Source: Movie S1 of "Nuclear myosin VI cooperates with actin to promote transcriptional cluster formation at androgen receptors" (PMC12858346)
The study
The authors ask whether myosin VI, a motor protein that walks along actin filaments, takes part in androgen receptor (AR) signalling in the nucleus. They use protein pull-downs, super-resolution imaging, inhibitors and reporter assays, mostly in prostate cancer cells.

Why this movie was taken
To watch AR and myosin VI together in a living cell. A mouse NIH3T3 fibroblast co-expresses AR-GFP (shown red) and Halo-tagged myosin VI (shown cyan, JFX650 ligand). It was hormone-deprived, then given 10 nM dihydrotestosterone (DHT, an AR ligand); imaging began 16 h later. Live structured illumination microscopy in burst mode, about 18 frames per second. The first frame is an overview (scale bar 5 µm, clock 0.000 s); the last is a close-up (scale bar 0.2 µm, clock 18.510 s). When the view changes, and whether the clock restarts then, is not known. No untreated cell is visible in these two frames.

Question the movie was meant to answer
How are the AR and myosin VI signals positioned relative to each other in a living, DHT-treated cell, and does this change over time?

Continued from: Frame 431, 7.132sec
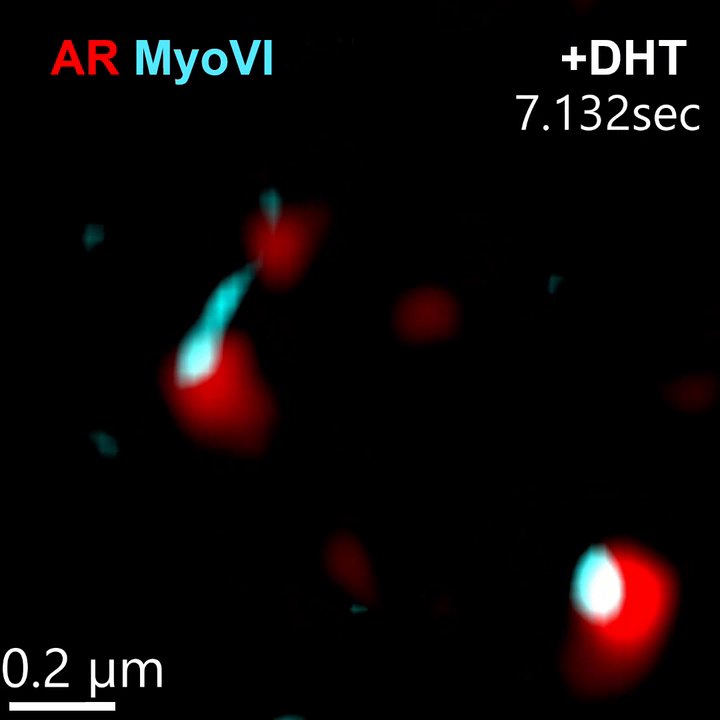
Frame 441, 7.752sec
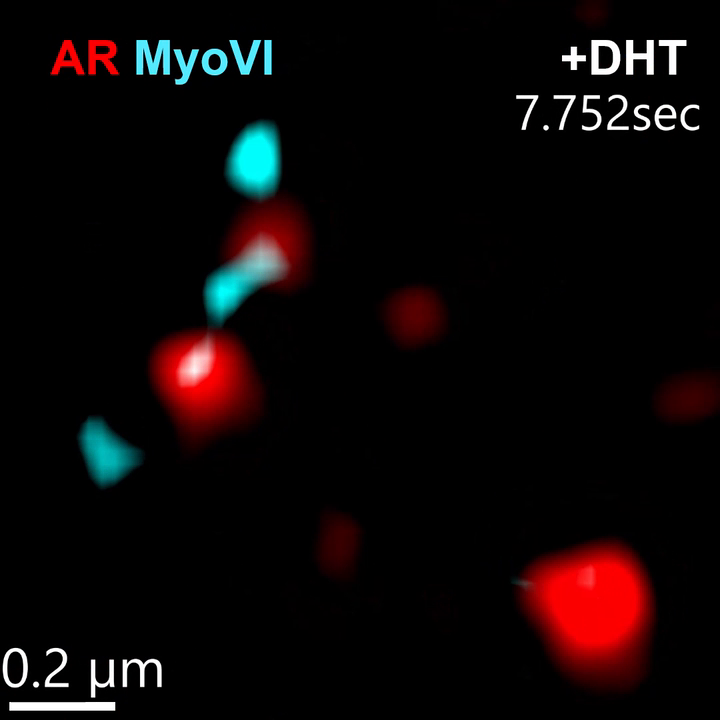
Myosin VI now links two AR foci for the first time: the strand from the middle focus reaches the upper one by 7.34 s, and by 7.55 s both ends overlap AR. By 7.75 s the strand thins to almost nothing at the middle focus, leaving a small spot there, while its other end widens within the upper focus. About 3 s ago a strand in this gap withdrew the opposite way. Motors stepping along one fixed-polarity actin filament would not explain both directions, so binding and release along a shared scaffold fits better, though actin is unlabelled.

The large focus loses about half of its overlapping motor by 7.34 s and all but a trace by 7.75 s, while its AR refills and stays strong. This ends more than 6 s of unbroken, if fluctuating, contact that began at about 1.1 s. Motor there seems dispensable for short-term AR clustering. At the middle focus AR brightens by 7.55 s, before its motor declines.

Bright puncta build up left of the middle focus and, at 7.75 s, just above the upper one, both outside detectable AR. They again suggest AR-independent clustering, or motor entering focus.

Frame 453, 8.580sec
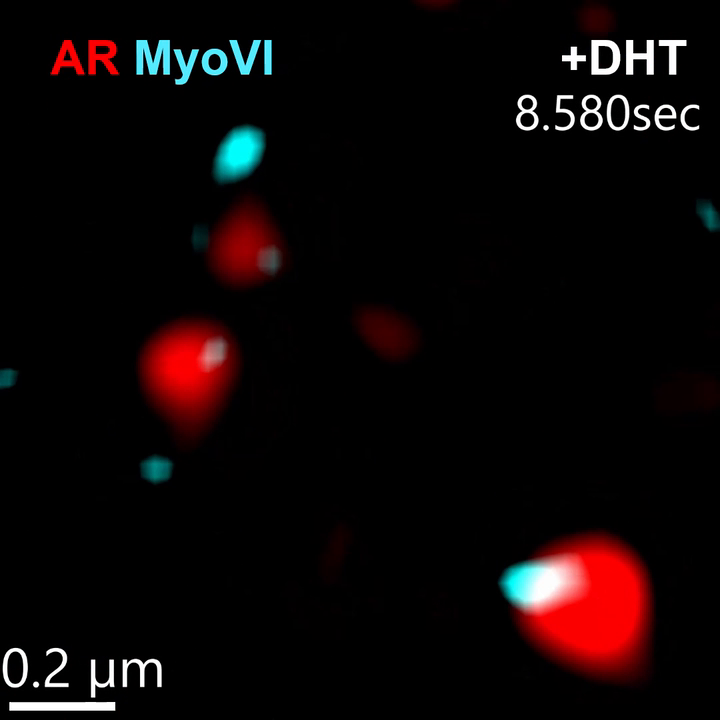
Myosin VI lets go of the scaffold between the middle and upper AR foci, then gathers again at the large focus. The strand still links the two foci at 7.96 s, and its end in the middle focus even brightens, so the earlier thinning was not transfer to the upper focus. By 8.17 s the bridge is gone, leaving a small spot in each focus. Loss along its whole length within 0.2 s fits release or axial movement better than motors walking to one end. The AR foci outlast it.

By 8.37 s the middle focus is bare and the upper nearly so. At 8.58 s small spots return to both, while the large focus, with only a faint edge spot since 8.17 s, gains a motor patch about 0.2 µm long across its margin. This third build-up suggests a recurrent binding site. The simultaneous gains could reflect a focus change, although the bright punctum above the upper focus shrinks meanwhile and remains outside AR.

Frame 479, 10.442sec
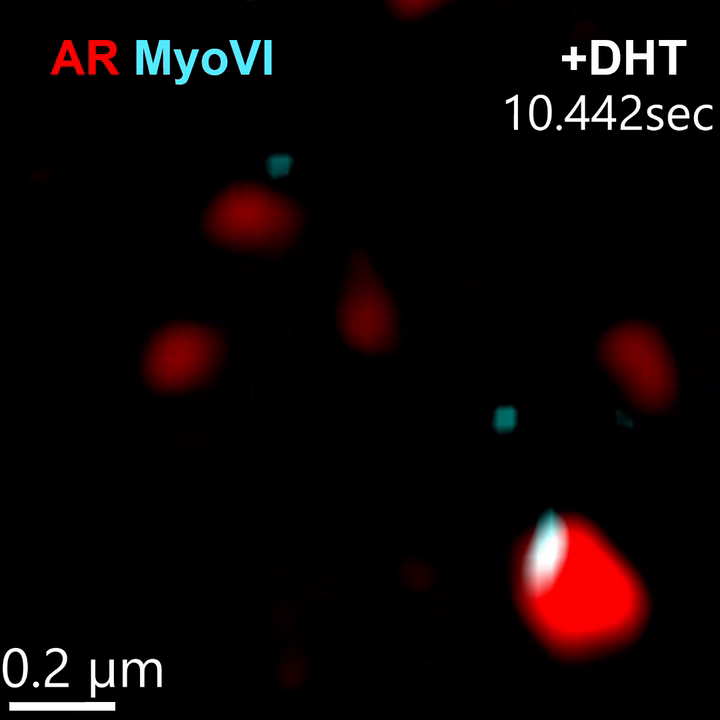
Myosin VI cycles again at the large AR focus while leaving the middle one. Its edge patch lasts to 9.0 s, then gives way by 9.2 s to a small spot near the AR centre, and at 9.6 s the focus is essentially bare. Motor is back on the upper-left margin by 9.8 s and lies mostly within AR at 10.4 s. This fourth build-up supports repeated occupancy of a lasting site, though the contact point varies. The middle focus is bare from 9.0 s, and its AR falls to about a third by 10.4 s.

The bright cluster above the upper focus enlarges and touches it at 9.2–9.4 s, partly because AR extends toward it. It then stretches a thin tail along the AR flank, splits by 10.0 s and nearly vanishes, so contact did not ensure capture. These opposite changes argue against a uniform focus shift.

A weak AR focus near the large one strengthens by 9.4 s, close to where a faint one faded about a second earlier, and motor appears at its edge at 9.6 s, so myosin VI does not visibly precede AR there. Below the middle focus, one isolated punctum is gone by 9.0 s as another grows from a faint speck about 0.4 µm away, favouring local assembly or axial arrival over lateral transport.

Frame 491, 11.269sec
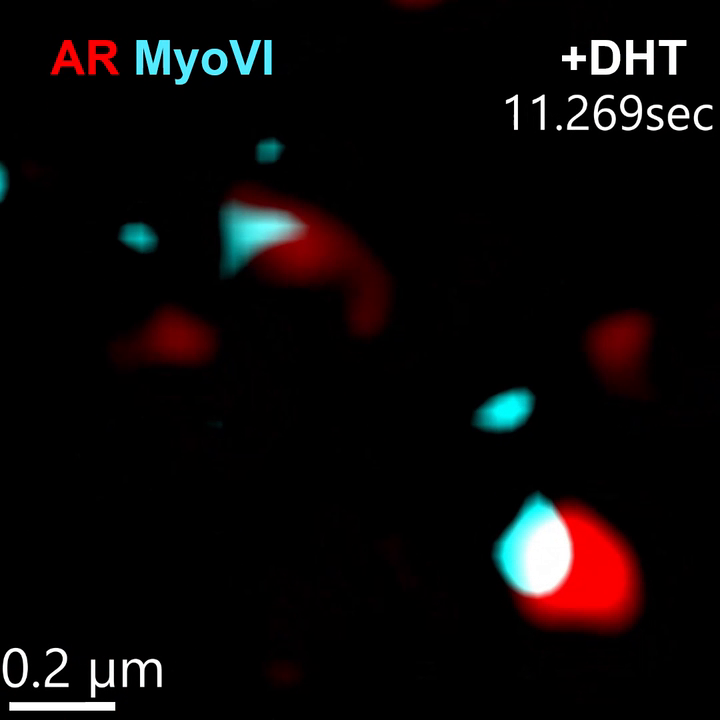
Myosin VI builds up strongly at the large AR focus, extending the same episode of occupancy rather than starting a new one. The motor patch grows gradually to 10.9 s, expands abruptly by 11.06 s, then holds at about 0.2 by 0.25 µm, covering part of the receptor signal and spilling past its margin. Net recruitment from diffuse or out-of-plane motor fits well. Yet the isolated punctum nearby also brightens and lengthens without detectable AR, so the gain is not receptor-specific and could include an axial shift.

AR bridges the upper focus and the weak focus to its right by 10.65 s, before motor overlaps either. The middle focus stays separate and keeps dimming, with no motor on it, so this is a different link from the one at about 2.4 s. Motor touches the bridge's outer end by 10.86 s and forms a bright wedge there by 11.27 s, partly exposed as AR withdraws. A second motor-free AR join suggests that neighbouring AR-bearing chromatin can link or come into register without myosin VI pulling it. The punctum above may have supplied the first contact, but local replacement is equally possible.

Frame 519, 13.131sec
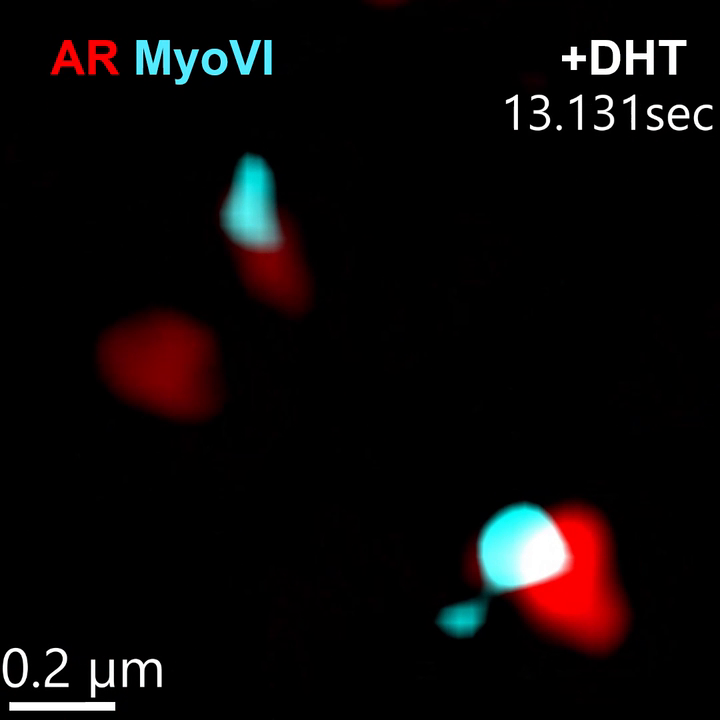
Myosin VI stays at the large AR focus throughout this interval. The patch remains about 0.2 µm across, extending the occupancy first seen at 9.8 s to over 3 s. The isolated punctum beside it vanishes by 11.48 s while the patch holds, so the earlier build-up there is less likely to be just a shared axial shift. Sustained size could still hide rapid exchange of individual motors. AR reshapes, extending a lower lobe by 12.5 s. A small motor satellite appears by 12.7 s, joined by a thin neck. It persists outside AR, suggesting attachment to a neighbouring scaffold, although merging is equally possible.

In the bridged AR assembly formed by the upper and right-hand foci, motor briefly stretches along the receptor at 11.48 s, then compacts at its outer end as the AR arm retracts. By 12.5 s it forms a strand pointing away from AR, anchored only by its inner end. The middle focus, which had almost faded, recovers: its AR spreads by 12.5 s and roughly doubles again by 13.1 s with no motor overlapping it, so receptor gain there does not need detectable myosin VI.

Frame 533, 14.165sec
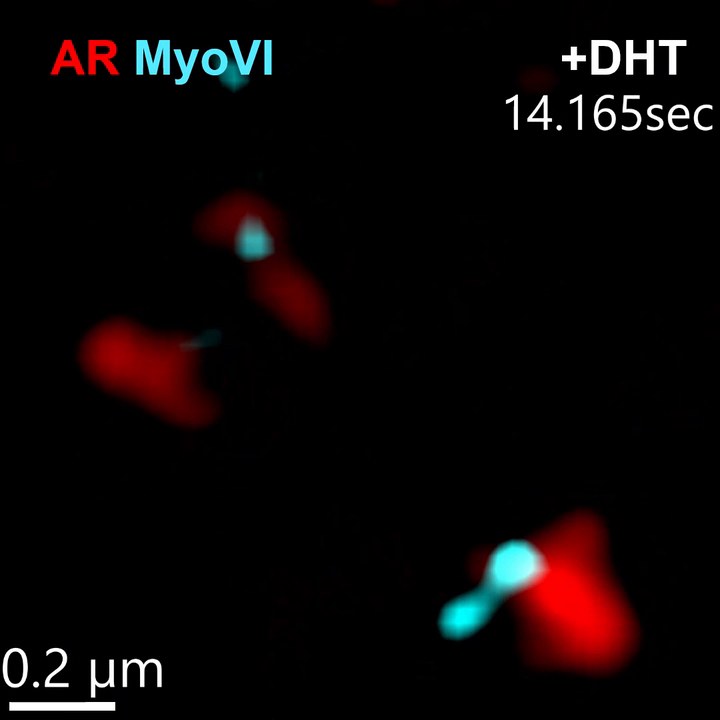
Myosin VI pulls back from the large AR focus while holding on beside it. The patch is still large at about 13.5 s, then shrinks by 13.96 s to a spot about 0.12 µm across that barely overlaps AR by 14.17 s, though this site has now held motor for over 4 s. The satellite outside AR brightens earlier, by 13.55 s, and its neck thickens. It gains nothing when the patch collapses, so the lost motor probably dispersed or left focus rather than moving there. The linked pair fits binding along a shared scaffold. AR at the large focus dims in the same step, mostly in its upper lobe, and its brightest core shrinks to less than half its former area. Both proteins may have loosened here, or the site may have tilted slightly out of focus.

At the upper AR site, the outward-pointing strand loses its free end by 13.55 s, leaving motor inside AR. That motor brightens at 13.96 s, as the large focus loses its own, then dims to a small spot between two AR lobes. The middle focus gains a faint edge punctum by 13.34 s, after its AR enlarged. The punctum nearly vanishes by 14.17 s as AR recedes from it, so receptor abundance did not secure lasting pairing.

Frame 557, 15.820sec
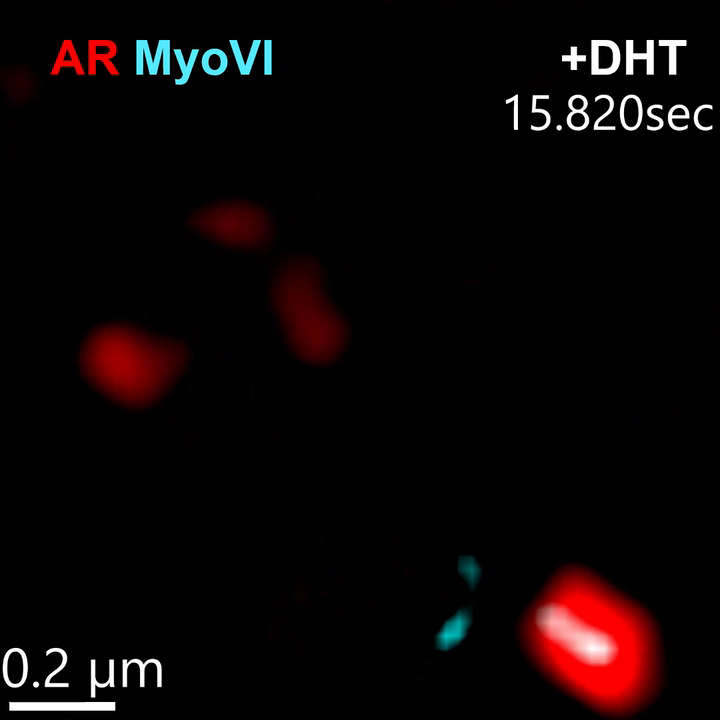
Myosin VI shifts from beside the large AR focus to deep within it, with much of the motor lost on the way. Its outer cluster and satellite fade to a dim curved streak by 14.99 s, just as a separate motor spot appears inside the far lower end of the receptor focus, about 0.3 µm from the margin contact. No motor visibly crosses the space between, so local recruitment or axial arrival fits that spot best. The outer motor then re-expands and reaches the AR margin by 15.4 s. At 15.6 s it forms one continuous curve, about 0.5 µm long, from the outer cluster through the margin to the inner spot. Within 0.2 s the outer part collapses to two specks, leaving a strand about 0.2 µm long inside AR. Total motor falls to about a third, so release of the outer part is the main change, although some inward redistribution along the continuous path is possible.

AR here brightens again from 14.37 s and compacts before the inner spot appears, so receptor gathering may expose binding sites. Occupancy has now lasted about 6 s, close to the first long stretch of contact. Meanwhile the upper focus loses its motor by 15.4 s and its AR dims, arguing against a uniform focus shift.

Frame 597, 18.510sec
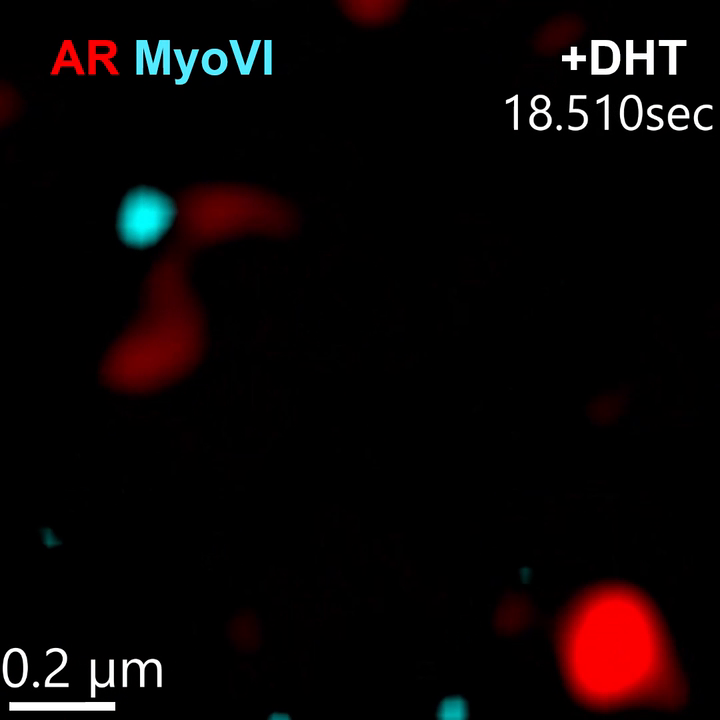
Myosin VI leaves the large AR focus and builds up at neighbouring sites, ending about 7 s of occupancy, slightly longer than the first stretch. The strand inside AR persists at 16.23 s, shrinks to a spot by 16.65 s and is gone by 17.06 s. AR stays strong and compacts while remaining bare, so local receptor abundance again does not secure the motor.

AR bridges the upper and right-hand foci for a second time by 16.23 s, with motor at its outer end and the middle focus again left out. Motor then gathers at the right-hand focus, lining its lower edge by 17.06 s and forming a crescent around AR at 17.68 s as the bridge breaks, which suggests binding at the assembly's surface. The middle focus gains a large motor patch by 17.68 s, which shrinks at 18.3 s and is gone by 18.5 s. Its AR joins the upper remnant from about 17.9 s, so the upper site changes partner, from the right-hand focus to the middle one. Motor brightens beside that junction without spanning it.

These opposing changes favour local, reversible association over steady transport, but axial motion remains possible, and direct binding or DHT dependence is not shown.

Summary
Androgen receptor (AR) is a hormone-activated transcription factor. Myosin VI is an actin motor with a large cytoplasmic pool and a smaller nuclear one. After 16 h in DHT, this fibroblast holds roughly 150 resolvable AR foci across the presumed nucleus. About a quarter of the clearer foci overlap or touch myosin VI, against about 6% when the motor pattern is displaced. In the overview (0 to about 18.5 s), many AR foci stay nearly in place while the motor comes and goes; the same foci keep their partners for seconds, and the excess pairing decays over roughly 5–15 s. The right-margin focus pairs three times: to about 6.5 s, from 7.7 to 9.4 s, and from about 13 s on.

The close-up replays the same period at the bright AR focus left of centre. This large focus starts bare, is touched by motor from 0.7 s, overlaps it from 1.1 to 7.5 s with a dip near 4.7–5.1 s, and is nearly bare at 7.75–8.4 s. Motor returns from 8.6 to 9.4 s, then stays from 9.8 s until about 16.9 s; the focus is bare at 18.5 s. Neighbouring sites often change in opposite directions. Reversible binding at lasting, probably chromatin-associated sites fits best, with no steady transport seen.

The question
The movie answers this partly. Most AR foci and most myosin VI are separate, but at a minority of foci they touch or partly overlap more often than local chance predicts, and this changes within tenths of a second to several seconds. The overview at 0 s shows the minority pairing. In the close-up, 0 s shows separation, 4.856 s motor within the middle focus and at the large one, 10.442 s motor inside the margin of the large focus, and 18.510 s that focus bare. Pairing shows no trend toward more over time. Axial movement, channel misregistration of about 0.05 µm and reconstruction noise could alter apparent overlap, and some images repeat while the clock advances. One treated cell, without an untreated control here or in the companion movies, cannot show direct binding, DHT dependence or any effect on transcription.

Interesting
1. Myosin VI repeatedly returns to one lasting AR focus, for roughly 1 to 7 s at a time. Shared coactivators or polymerase could provide the binding site; in other cells nuclear myosin VI helps hold RNA polymerase II in clusters (PMC8924246). Confidence: moderate to high for recurrence, low for cause. Test with fast volumetric imaging, single-molecule tracking and myosin VI inhibition.

2. The upper AR focus is linked by AR to changing partners: the middle focus near 2.4 s and again from 17.9 s, and a weak right-hand focus near 10.65 and 16.2 s. A motor strand spans the upper–middle gap at 7.3–8.0 s, and one at 4.0 s reached part of the way. A shared chromatin or actin scaffold could link these sites. In a companion treated cell with labelled actin, about an eighth of nuclear motor puncta touched actin, above the roughly 5% expected by chance but far from all. Confidence: low. Test by imaging actin and DNA around such strands, then disrupting actin.

3. AR foci can appear, enlarge or stay bright without detectable motor, which often occupies only an edge or subregion. Myosin VI may therefore be dispensable for short-term clustering and bind a specialised part. Confidence: moderate for independence, low for the subregion. Test with acute myosin VI depletion, and with registered imaging alongside polymerase II or nascent RNA.

